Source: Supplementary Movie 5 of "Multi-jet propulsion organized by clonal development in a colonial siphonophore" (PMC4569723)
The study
The authors film colonies of the physonect siphonophore Nanomia bijuga, hand-collected at Friday Harbor, and measure how the individual jet-producing members (nectophores) contribute to whole-colony swimming. Nectophores are genetically identical; they bud in sequence near the float (pneumatophore) at the anterior end, so the youngest and smallest lie there and the older ones lie further back. Together they form the nectosome, in one plane on either side of a central axis.

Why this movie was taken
It follows nectophore activity and colony movement at high speed. One untreated colony, a single grayscale view that appears to be bright-field collimated light; no stain or fluorescent marker. Each nectophore encloses a fluid-filled cavity (nectosac) with a velar opening through which the jet leaves. Recorded at 1,000 frames per second; the playback interval is not stated and many frames are duplicates. No clock or scale bar; nectosomes in the study were under 2 cm long.

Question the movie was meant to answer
Which nectophores contract during the sequence, and what, if anything, happens to the position and orientation of the colony?

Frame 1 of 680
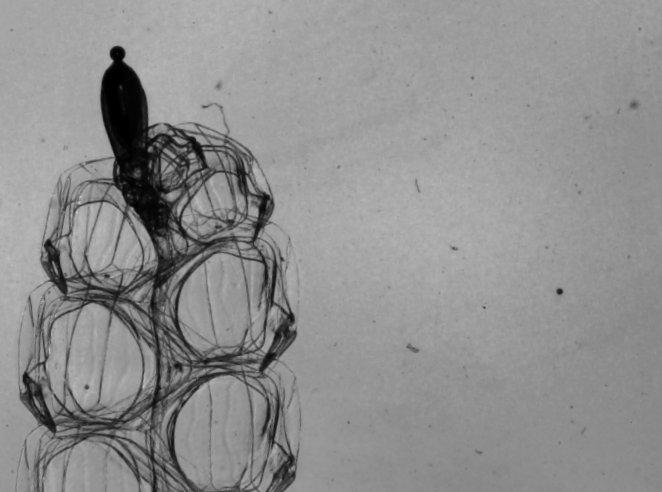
This is the front end of a Nanomia nectosome, a team of genetically identical swimming bells budded in sequence below the gas-filled pneumatophore, whose gas makes it nearly opaque here. A tightly folded bud and a small nectophore sit just below the float on one flank, with another fairly small one opposite. Larger, older nectophores alternate down the stem and continue out of view.

In siphonophores, striated muscle lining the nectosac squeezes it and drives water through the velar opening; when the muscle relaxes, the elastic mesogloea re-expands the bell and it refills. These velar openings lie along the outer margins and appear angled outward and backward, so a jet should push the colony forward and toward the opposite side. Matched jets on both flanks would largely cancel the sideways component, while one-sided jets would leave a torque, greater where the lever arm to the colony's centre of rotation is longer. The movie therefore tests which members fire and whether the colony advances, turns or does both.

For now the visible developed nectophores look relaxed and filled: their nectosacs are broad and rounded, and none is clearly squeezed. The colony is probably between pulses, though a single frame cannot show whether it is drifting.

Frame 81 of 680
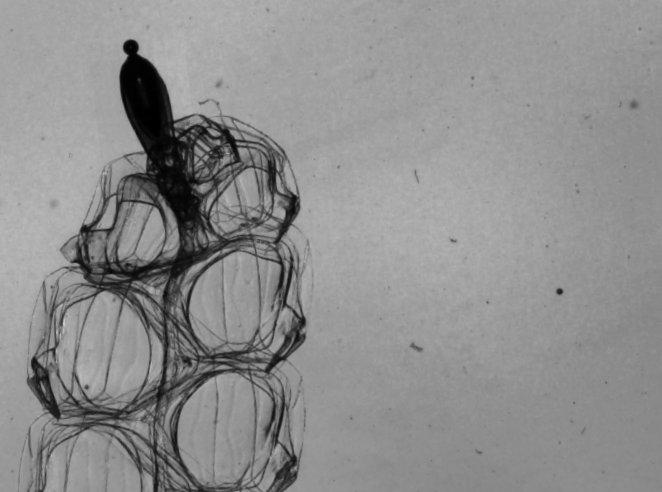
A single young nectophore, opposite the folded bud, is firing and turning the colony. Its nectosac narrows and its wall darkens, probably as the contracting muscle sheet thickens and folds, while the velum everts into a nozzle pointing mainly outward from the flank. The jet itself is invisible, but this shape change implies that water is being expelled.

The velum pushes out early, by about frame 30, while the colony has barely moved; the older nectosome then turns nearly four degrees toward the bud-bearing flank with increasing speed, as expected when thrust must first accelerate the colony and the water around it. The front shifts most and the older nectophores progressively less, so this is mainly rotation about a point further back, with little advance. The youngest members also lead the older ones, so the stem flexes under the jet as well as turning. Youth and small size are offset by position: a weak jet here has a long lever arm.

The pneumatophore's tip lags its base, probably through drag and inertia on a flexible stem. The other nectophores in view stay rounded, suggesting selective recruitment, though members out of view could be active.

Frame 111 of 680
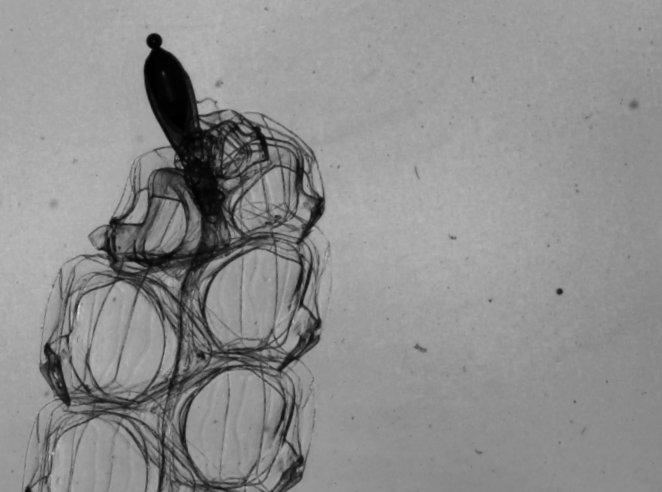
The same young nectophore is still driving the turn, probably because its muscle keeps shortening. Its nectosac has narrowed further and the darkened wall encroaches on the clear lumen, while the velum stays everted as an outward-pointing nozzle. The shrinking cavity implies that expulsion continues, with no sign yet of refilling.

The colony swings steadily toward the bud-bearing flank by roughly another three degrees. The firing flank moves forward while the opposite flank hardly advances, and sideways travel decreases from the float backward. The nectosome in view therefore rotates almost as a rigid unit, with its effective pivot behind the visible members and toward the bud-bearing side. The stem also moves slightly forward, so there is some advance, much smaller than the sideways swing at the front.

The pneumatophore is carried along but barely changes its own angle, so it still trails the turning stem, probably held back by drag. The older visible nectophores remain rounded, which strengthens the case for selective recruitment.

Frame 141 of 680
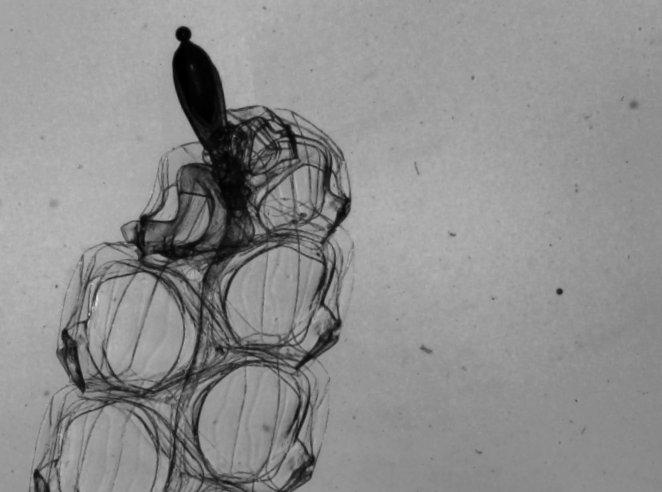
The young nectophore is still contracting and the colony is still turning, but the turn is no longer clearly speeding up. The nectosac's clear lumen shrinks further as the dark muscular wall closes in from the stem side and near the opening, and the velum remains an outward-pointing nozzle. The bell's outer surface changes much less than this inner lining, so the mesogloea between them is probably being deformed, storing elastic energy for the refill, which has not begun.

The nectosome turns about three more degrees toward the bud-bearing flank, roughly as much as in the previous interval. A steady rate suggests that jet torque is now nearly balanced by drag, although weakening thrust plus momentum would look similar. The firing flank again moves forward while the opposite one barely does, so rotation still outweighs advance.

The pneumatophore shifts sideways but tilts little, increasing its bend against the stem. The other visible nectophores stay rounded, so a contraction wave has not spread among them.

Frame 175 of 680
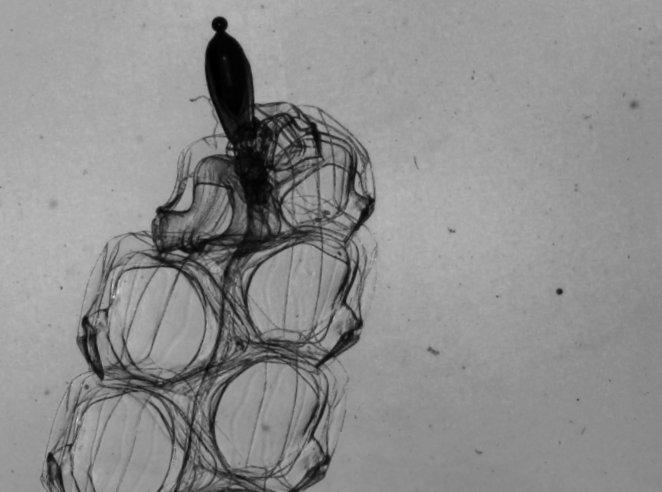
The young nectophore has finished its jet and is switching to refill, while the colony keeps turning on momentum. The everted velum persists to about frame 155, then shortens, bunches at the opening and folds into the cavity within roughly ten frames. So quick a flip probably marks reversal from outflow to inflow, although the velum is itself muscular and its shape is under nervous control (PMC13327542). The dark wall then pales and spreads out, and the lumen has begun to widen, consistent with muscle relaxing and stretched mesogloea recoiling. The bell is still far from its rounded resting shape, so refilling is at an early stage.

The older nectosome turns about two and a half more degrees toward the bud-bearing flank, roughly a third slower than before, as drag acts once jet torque fades. The front, which had flexed ahead of the older bells, begins to fall back into line with them. The pneumatophore now catches up: its tip travels farther than its base and its bend against the stem shrinks, probably through its own momentum and elastic straightening of the stem.

The other visible nectophores remain rounded, so no visible partner has fired to oppose or extend the turn.

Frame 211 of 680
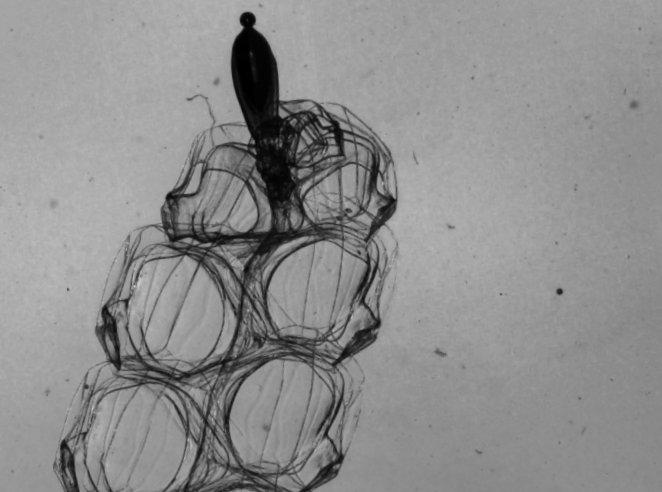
The young nectophore is refilling, probably driven mainly by recoil of mesogloea deformed during the jet. Its clear lumen widens toward the stem, the dark wall thins and pales, and radial folds spread apart. The opening lags the stem's swing, so the bell is also lengthening outward, at least as fast as it shortened during the jet. The velum stays folded inward at the mouth, consistent with inflow, and the cavity has still not regained its rounded resting shape. This brisk early expansion is what a strongly loaded elastic wall should give once its muscle relaxes.

The nectosome coasts about two more degrees toward the bud-bearing flank; the front still travels farthest and the firing flank still moves forward. Refilling does not visibly reverse the turn: slow inflow drawn from many directions should produce much less reaction than a focused outward jet. The front's lead over the older bells keeps shrinking, probably as the flexed stem straightens. The float now travels almost with the stem, tip only slightly ahead of base, so most of its catching up is over.

The other visible nectophores remain rounded, so one pulse by one young member still accounts for the turn.

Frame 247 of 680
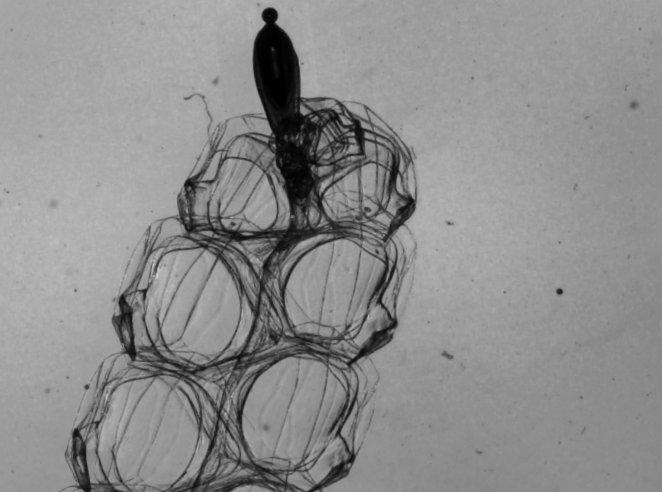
The young nectophore is still refilling, and the colony is still coasting. The shaded wall nearest the float becomes paler and more transparent, probably as the muscle sheet stretches and thins again. The clear lumen widens and rounds, and the bell lengthens outward at about half the previous rate, with roughly four-fifths of the opening's inward travel now undone. Recoil should weaken as the deformed mesogloea nears its unstressed form, which would explain this slowing. The velum is still gathered inward but need not choke the inflow: in other Nanomia recordings the velum widens faster than the bell during refill (PMC6784285).

The nectosome turns about two more degrees toward the bud-bearing flank, at almost the same rate. The firing flank still moves forward more than its opposite, and the front still travels farthest. Such a gentle decline in turning suggests that the colony and the water it carries have substantial momentum relative to drag. The float tilts only about half as much as the stem, so it is carried along without following the whole rotation.

The other visible nectophores stay rounded, so none is braking or renewing the turn.

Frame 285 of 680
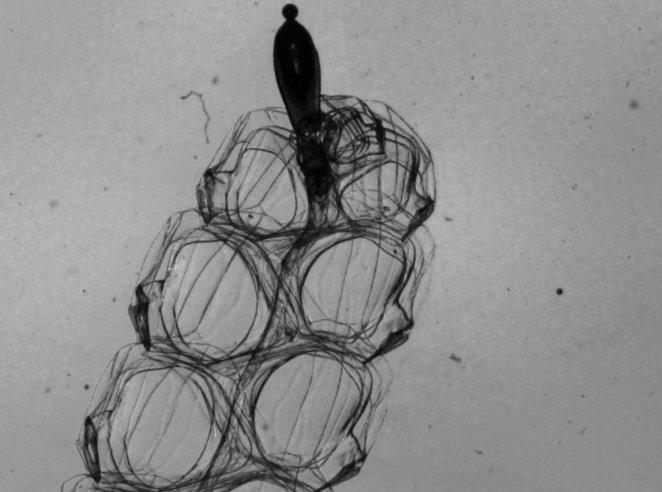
The young nectophore is completing most of its refill, and its nectosac is regaining its roundness. Its clear lumen broadens modestly, its rear outline bows toward the next older bell, and the shaded wall nearest the float keeps fading. The opening is now almost back at its resting distance from the stem. This fits mesogloea recoil stretching the relaxed muscle sheet thin again. The velum stays gathered at the mouth, so inflow has probably not ended.

The colony keeps coasting toward the bud-bearing flank, turning about two degrees. Its front still shifts farthest sideways. Measured along the tilted stem, both flanks advance, the opposite one about a third as far as the once-firing one, so some forward motion accompanies the rotation. The front has now almost lost its lead over the older bells, as if the flexed stem has straightened. The float is carried sideways with little tilt of its own. A suspended fleck off the bud-bearing flank drifts outward, consistent with the swinging colony pushing water ahead of it, which would add to the effective inertia.

No other visible nectophore contracts, so the turn continues without an obvious new jet.

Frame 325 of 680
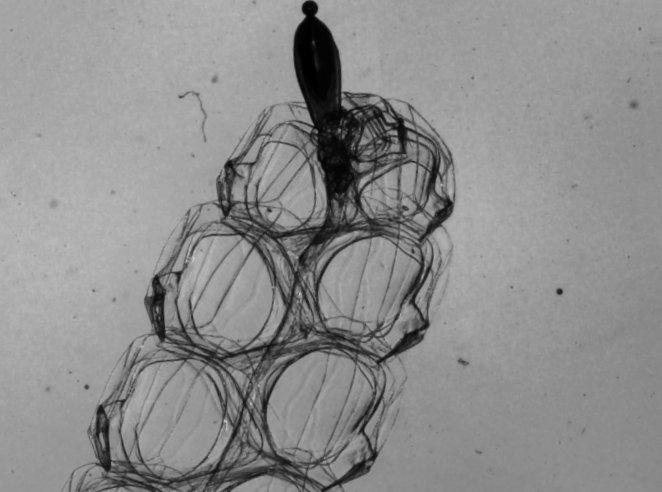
The colony is still coasting through the turn, while the young nectophore is nearly refilled and changing little. Its nectosac keeps the wider, more rounded lumen it had regained, the wall nearest the float stays pale, and the velum remains gathered at the mouth. The refill is therefore in its slow tail, probably because the mesogloea is close to its unstressed shape and has little recoil left.

The nectosome turns about two more degrees toward the bud-bearing flank, only about a tenth slower than in the last interval. The front travels roughly twice as far sideways as the oldest visible bells. Both flanks advance along the stem, the once-firing one nearly three times as far. Such persistence fits a colony carrying entrained water; the fleck off the bud-bearing flank is again pushed outward. A weak contribution from members out of view cannot be excluded.

The float is carried sideways with almost no tilt, so it again rotates less than the stem. No other visible nectophore contracts to stop or extend the turn.

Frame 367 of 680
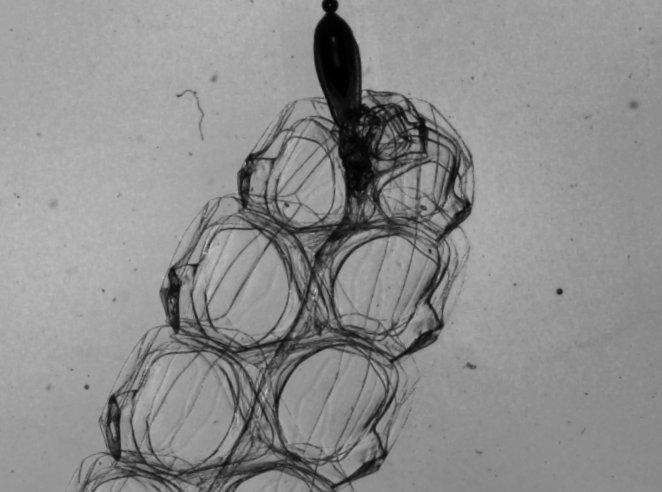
The colony is still coasting through the turn, and the young nectophore has nearly finished its refill. Its nectosac keeps almost the same broad, rounded lumen and pale wall, so any remaining recoil of the mesogloea is adding little volume. The tissue at its mouth loses its bunching and closes toward the narrow form seen at the resting older bells, probably because inflow through the velum is fading. It has not begun a second squeeze.

The nectosome turns just under two more degrees toward the bud-bearing flank, slowing slightly as drag wears down its momentum. The float and the youngest pair travel nearly twice as far sideways as the oldest fully visible bells, and the flank that fired still moves forward more than its opposite. The fleck beside the bud-bearing flank keeps drifting outward, again consistent with moving water around the colony helping to sustain the turn. The float shifts sideways with almost no tilt, so its bend against the stem grows slightly. No other visible nectophore contracts, although members out of view could still contribute.

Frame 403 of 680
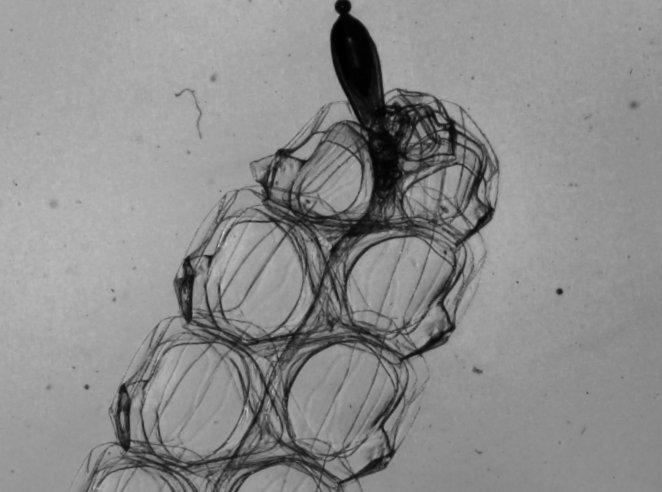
The same young nectophore is firing a second jet, renewing a turn that had been coasting. Its velum flips outward early, within a few frames, into a nozzle pointing away from the flank. The nectosac then narrows progressively, and the wall nearest the float darkens as the muscle sheet probably thickens and folds. Because the bell had almost regained its resting shape, this pulse begins with a nearly full cavity. The clear lumen is still shrinking, so expulsion continues.

The older nectosome turns a little over two degrees toward the bud-bearing flank, slowly at first and then about twice as fast by the end, while the front swings roughly twice that angle. The stem therefore flexes first and the older bells follow, as in the first jet. The second impulse adds to momentum left by the first, and the older members on the firing flank move forward. The float's base is pulled sideways faster than its tip, so it tilts back toward the firing flank, as before.

The other visible nectophores remain rounded. Repeated activation of this one member, without visible spread, strengthens the case for selective recruitment. Nectophores can also pulse on their own, probably from pacemaker neurons in the bell margin (PMC13327542), so either a local stem command or an intrinsic rhythm could explain it.

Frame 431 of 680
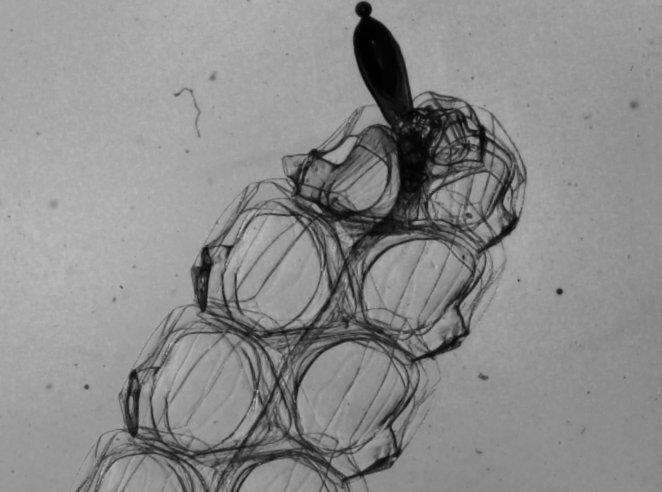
The young nectophore is still in its second jet, and the colony is turning at least as fast as just before. The nectosac narrows further as its wall darkens and spreads over the clear lumen from the stem and float sides, while the velum stays everted away from the flank. Near the opening, the muscular lining is drawn inward but the bell's outer surface follows much less. The mesogloea between them is therefore probably thickening and again storing energy for refill. Expulsion has not visibly ended.

The nectosome swings another three to four degrees toward the bud-bearing flank. The firing flank moves clearly forward and the other barely does, so torque still dominates over advance. The float's base is pulled sideways faster than its tip, tilting the float four to five degrees the opposite way and sharpening its bend against the stem. This repeats the first jet's lag and fits a passive, drag-loaded float.

The other visible nectophores stay rounded, so among them the second impulse also comes from this member alone.

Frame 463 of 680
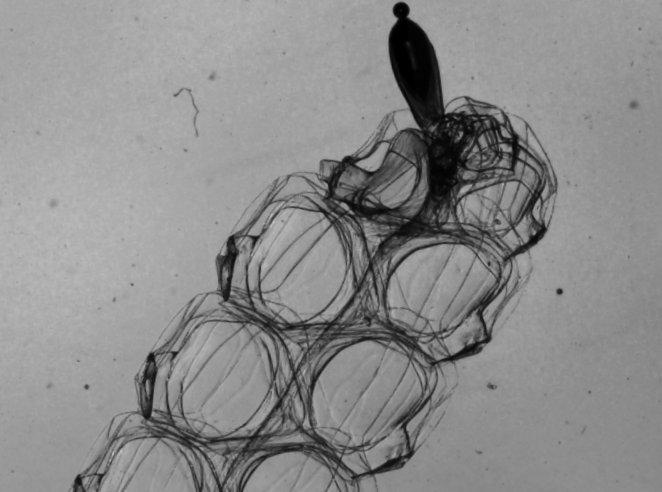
The young nectophore is still delivering its second jet, and the colony keeps turning. Its darkened wall closes in from the stem and float sides, and the clear lumen shrinks to a smaller window, while the velum stays everted as an outward nozzle. The lining nearest the float pulls into a deep concavity beneath a bell surface that follows much less, so the muscle is probably still loading the mesogloea for refill. Nothing yet suggests inflow.

The nectosome turns roughly another three to four degrees toward the bud-bearing flank, with no obvious acceleration, so torque and drag may again be near balance. The firing flank advances more than its opposite, and the front travels about twice as far sideways as the oldest fully visible bells.

The float has stopped tilting backward: its tip now moves at least as far as its base. It catches up before the jet ends, earlier in the pulse than last time, perhaps because the bent stem pulls it along elastically. The other visible nectophores remain rounded.

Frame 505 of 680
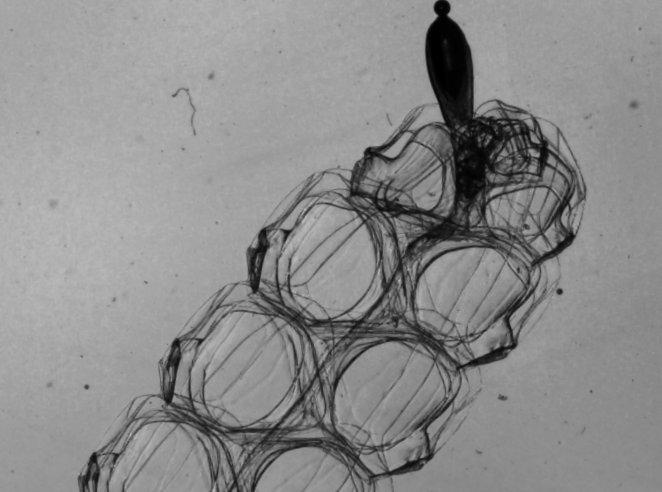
The young nectophore has ended its second jet and begun refilling, again while the colony keeps turning. The jet persists briefly; its everted velum then shortens, bunches at the opening and folds inward within about ten frames, probably as flow reverses. The nectosac then re-expands more gradually: the dark wall pales, its folds fan apart and the clear lumen widens toward the stem. Relaxing muscle and recoiling mesogloea would explain this sequence, which repeats the end of the first pulse. The concavity nearest the float has only partly opened out, so refilling is incomplete.

The nectosome turns roughly another three degrees toward the bud-bearing flank, at little more than half the previous rate, so the turn slows once the jet stops but momentum probably sustains it. Both flanks now advance along the stem, the firing one more than twice as far. The front's lead over the older bells shrinks, as the flexed stem again falls back into line.

The float's tip now clearly outruns its base, straightening its bend against the stem. The other visible nectophores stay rounded, so no visible member opposes the turn.

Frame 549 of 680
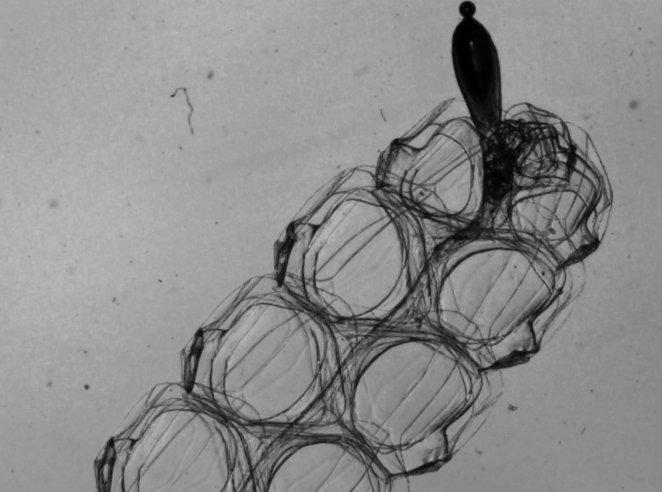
The young nectophore is well into its second refill, while the colony coasts on the momentum its jet left behind. The nectosac's shaded wall keeps paling, its folds spread apart, and the clear lumen widens steadily toward the opening. The concavity nearest the float becomes shallower but has not disappeared, so the mesogloea is probably still recoiling and stretching the relaxed muscle sheet. The velum stays folded inward, consistent with continuing inflow.

The nectosome turns about two and a half more degrees toward the bud-bearing flank, roughly a quarter slower than in the previous interval, which still included the end of the jet. Drag is probably slowing it without jet torque to compensate. Both flanks advance along the tilted stem, the firing one about twice as far as the other, so the colony is gaining ground while it turns. A fleck beside the bud-bearing flank drifts outward again, consistent with water moving with the colony.

The float now travels sideways with almost no tilt, so its catching up has ended. The other visible nectophores stay rounded, leaving the turn unopposed among them.

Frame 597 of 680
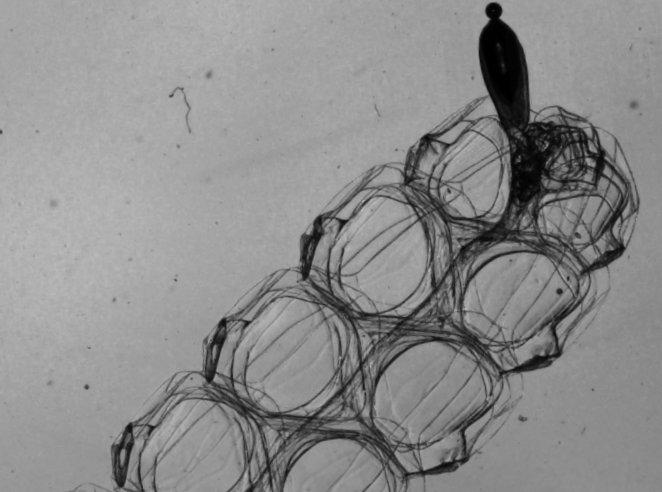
The young nectophore is in the last part of its refill, and the colony coasts along a curved path, advancing along its stem almost as far as it moves sideways. The nectosac's clear lumen rounds out gradually, the concavity nearest the float flattens further, and its wall stays pale, as expected if recoiling mesogloea is stretching relaxed muscle. The velum remains folded inward, so refill is probably unfinished.

The nectosome turns roughly two and a half more degrees toward the bud-bearing flank, slightly slower than before. Both flanks advance, the once-firing one about twice as far. Advance along the stem is larger than in the coast after the first jet, so the second jet probably added forward momentum as well as rotation, although contributions from members out of view remain possible.

The float again moves sideways almost without tilting. The fleck beside the bud-bearing flank drifts farther outward, consistent with water displaced by the colony. No other visible nectophore contracts.

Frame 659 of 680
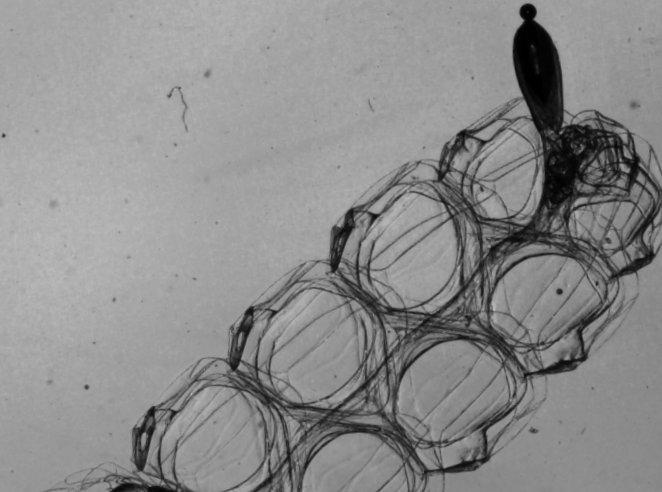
The young nectophore has nearly completed its second refill, and the colony keeps coasting through the turn without a third jet. The nectosac fills out only slightly, its wall stays pale, and the concavity nearest the float is now shallow. Mesogloea recoil is probably almost spent. The velum remains gathered inward, so slow inflow may continue.

The nectosome turns between two and a half and three more degrees toward the bud-bearing flank, at a rate about 15% lower, so drag is slowly winning. Both flanks advance along the stem, the once-firing one more, so forward momentum persists with the rotation. The float again barely tilts. Two pulses from one small, front-placed member have now accompanied a turn of about 44 degrees, showing how a long lever arm can make weak jets effective.

Forward motion brings opaque tissue with fine transparent folds into view behind the oldest fully visible bell on the once-firing flank. This is probably the front of the siphosome, where the feeding and digestive zooids are crowded. It is as opaque as the float, whereas the nectophore that contracted stayed translucent, so a squeezed older bell is unlikely. The other visible nectophores stay rounded.

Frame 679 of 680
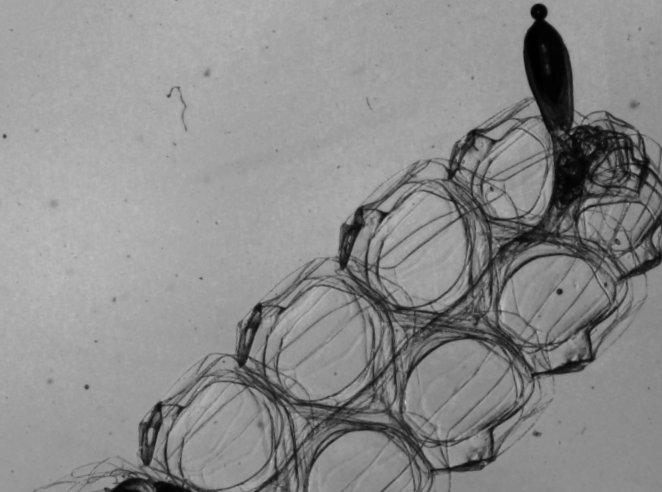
The colony ends the movie still coasting through its turn, with no third jet. The young nectophore keeps its rounded, clear nectosac, pale wall and inward-gathered velum almost unchanged, so its mesogloea has probably little recoil left and the bell is close to ready for another pulse.

The nectosome turns a little under one more degree toward the bud-bearing flank, slightly slower than before. Both flanks edge forward, the once-firing one more, so rotation and advance continue together. This slow decay again fits momentum of the colony and its entrained water outlasting the jet.

In answer to the movie's question, among the members clearly in view only this small, anterior nectophore contracted, twice, and the colony turned about 45 degrees away from it while moving forward along a curved path. That supports a steering role for young members placed far from the pivot; in other Nanomia turns, typically only one anterior nectophore fires (PMC6784285). The opaque tissue behind the oldest visible bells is probably siphosome and shows no contraction, but some posterior bells stayed out of view for part of the movie, so a hidden contribution remains possible.

